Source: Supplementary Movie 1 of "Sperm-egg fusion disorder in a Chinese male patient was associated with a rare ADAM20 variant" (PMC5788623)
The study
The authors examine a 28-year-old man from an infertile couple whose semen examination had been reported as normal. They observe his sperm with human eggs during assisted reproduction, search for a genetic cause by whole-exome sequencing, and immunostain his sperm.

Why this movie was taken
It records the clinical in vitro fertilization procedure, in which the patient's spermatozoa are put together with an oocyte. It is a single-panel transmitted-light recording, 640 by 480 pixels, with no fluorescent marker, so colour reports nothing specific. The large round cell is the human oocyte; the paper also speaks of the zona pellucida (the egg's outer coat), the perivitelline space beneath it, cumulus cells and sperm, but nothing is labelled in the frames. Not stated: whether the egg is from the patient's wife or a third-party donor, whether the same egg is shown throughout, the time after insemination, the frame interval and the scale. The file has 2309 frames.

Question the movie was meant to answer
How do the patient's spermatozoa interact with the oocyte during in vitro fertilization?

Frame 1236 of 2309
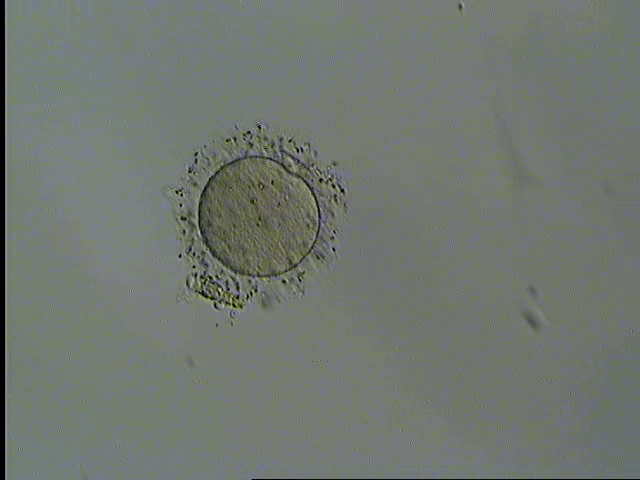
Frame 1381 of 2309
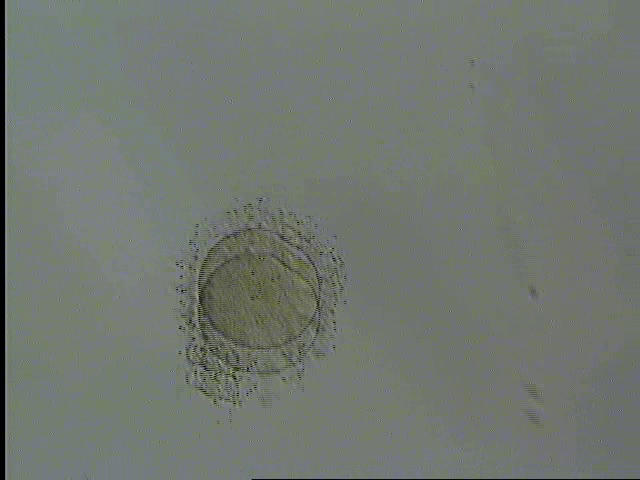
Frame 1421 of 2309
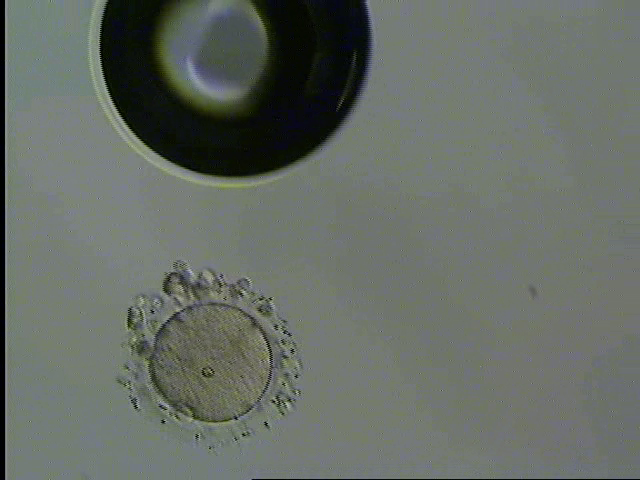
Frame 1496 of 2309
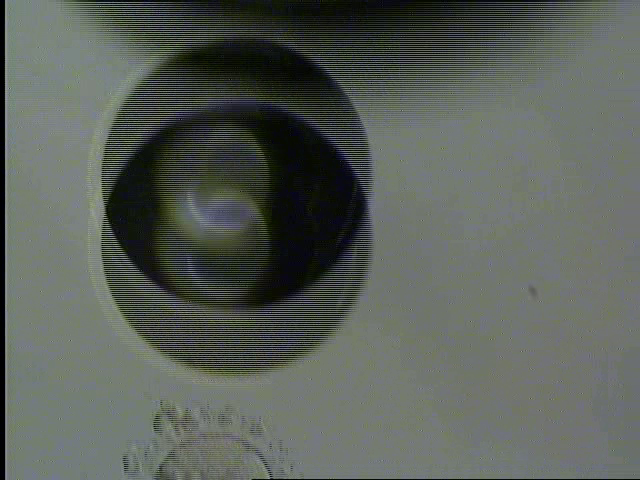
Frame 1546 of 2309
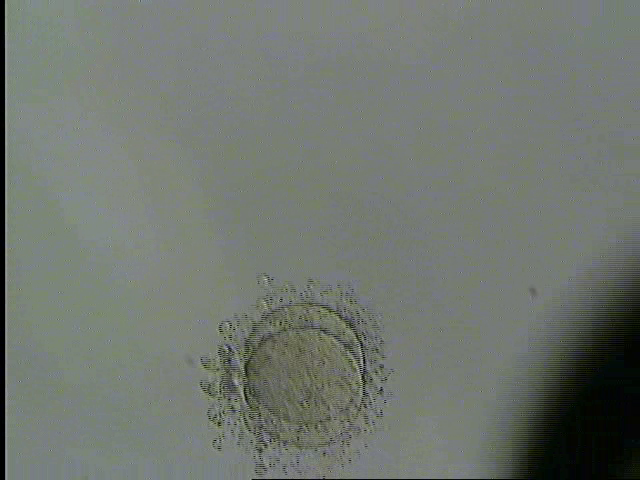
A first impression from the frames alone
Failed activation after unseen fusion could also fill the perivitelline space. Seen: several sperm lie under the zona and no pronuclei appear. The earlier notes counted the missing pronuclei against prior fusion. Established: an egg that receives no effective calcium signal, as with defective sperm PLCZ1, may release no cortical granules and form no pronuclei, and mouse sperm lacking PLCZ1 allow polyspermy. Inference: one or more sperm could have fused silently and left the egg unactivated with the zona still open, so the movie does not separate a fusion defect from an activation defect.

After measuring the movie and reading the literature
Sperm move under egg coat; silent fusion unlikely
In at least one of six filmed egg views, the patient's sperm keep moving along the egg surface beneath its coat; the movie cannot tell whether another sperm had already entered, but the same man's sperm reportedly fertilized eggs normally when injected, which argues against an egg-activation (PLCZ1) defect.

The test that would decide this finding, staining DNA in the egg cytoplasm, was not done in the paper and cannot be done on the movie. Pronuclei cannot be scored either, and my own shuffle control removed most of my motion counts.

A human egg normally lets one sperm fuse; that sperm triggers a calcium signal that closes the coat and starts pronucleus formation. The first reader asked whether these eggs had already been entered by sperm unable to give that signal, leaving the coat open to others.

Moving sperm under the coat are established in one of six egg views. In egg E, 4 tracks slide along the layer 3-7 px outside the egg edge, against a mean of 0.2 and maximum of 2 with frames shuffled. Enlarged frames show a body touching the egg edge, travelling along it and back, while neighbouring sperm stay put. The crowded egg F gave 18 tracks but 32.7 after shuffling, so that count is not evidence. C and D1 gave one track each, no better than shuffled, and B and D2 gave none; D2's 13 frames are too few to call it empty. Dark traces near the egg in F, B, C and D1 are suggestive by eye only.

The missing pronuclei carry no weight: planted rings were recovered in only two of six views, and the insemination was short with no stated time.

The reader's logical point stands: a moving sperm is probably itself unfused, since fusion stops motility in mouse, but that says nothing about another sperm already inside. The movie does not separate the two defects.

The proposed cause is nevertheless unlikely from the rest of the case. The paper reports normal fertilization of the wife's eggs after injection, nine high-quality embryos and a pregnancy, with no mention of artificial activation, although its methods omit the procedure. Mouse sperm lacking PLCZ1 give 1.6% pronuclei after injection against 100% in wild type. In men with bi-allelic PLCZ1 mutations, 18 of 22 IVF eggs were polyspermic. Normal activation after injection, half of the reader's own refuting condition, is therefore reported; the other half, egg DNA, is untested.

The best match is a block at adhesion or fusion, as in Spaca6-null mouse sperm, which gather under the zona and are rescued by injection. I give that 73%, early or slow fusion 17%, silent fusion with failed activation 5%, and an egg problem 4%. The under-zona sperm are the paper's own report and the activation mechanism is known elsewhere. Figures 1 and 2 and Supplementary Figure 1 show no eggs, and ADAM20's role is not tested here.

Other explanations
A. Silent fusion plus failed activation (the reader's idea), about 5%. For: compatible with the movie; Plcz1-null mouse sperm delay both polyspermy blocks and leave some fertilized eggs without pronuclei (15 of 90). The dark smear over E's rim cannot be placed in depth. Against: Plcz1-null mouse sperm give 1.6% pronuclei after ICSI versus 100% wild type; human bi-allelic PLCZ1 gave polyspermy in 18/22 IVF oocytes and ICSI generally relied on artificial activation, though one case had six 2PN in an ICSI cycle without it. This patient's ICSI reportedly worked. If injected eggs already held a silent sperm, extra pronuclei would be expected (inference); none are reported, but no counts are given.
B. Too early or slow fusion, about 17%. For: 'short insemination period'; the second polar body is out in 80% of fertilized eggs by 4 h and about 90% by 6 h. Against: third-party egg also failed.
C. Egg or coat problem, about 4%. Against: third-party egg failed too; but no control sperm on the wife's eggs is described.
D. Track artefact from wobble: likely for much of the F count, unlikely for E (4 versus shuffled maximum 2; neighbours static). About 1% as an explanation of the whole case.

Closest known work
Nearest: PMC7093486 (opened, passages): Spaca6-null mouse sperm accumulate under the zona, do not fuse, and ICSI rescues. Same phenotype; differs in species, gene and proper controls.
PMC5788623 (source, opened): same observation, read as a fusion disorder; activation not discussed.
PMC5778054 (opened, passages): Plcz1-null mouse sperm, delayed polyspermy blocks, IVF polyspermy up to 82.4%, ICSI pronuclei 1.6%. This is the reader's mechanism; the patient's ICSI outcome differs.
PMC10227596 (opened, passages): human bi-allelic PLCZ1, 18/22 IVF oocytes polyspermic.
PMC12695003 (opened, passages): PLCZ1 case with failed IVF and poor ICSI even with artificial activation.
PMC12894720 (opened, passages): motility arrest on fusion in mouse.
PMC10719215 (opened, passages): second polar body timing and early rescue ICSI.
Left as new: nothing established; only an untested caveat on this one patient.

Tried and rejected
Frame-order shuffle rejected the track counts in F (18 real, 32.7 shuffled), B, C and D1; the shuffle also scrambles real movers, so it shows the counts are not discriminating there, not that nothing moves. D2 as an internal negative was dropped: 13 frames are too few (E passes in only 2 of 5 such windows). First circle fits on F and C failed from wrong centres and were redone. Motion and comb maps light up the whole rim because eggs wobble; not used as evidence. Ring detection for pronuclei failed its planted control in 4 of 6 windows. Interior tracks in F (5) and C (1) are ambiguous in depth. Searches for other ADAM20 cases and human failures of fusion found no independent human confirmation.

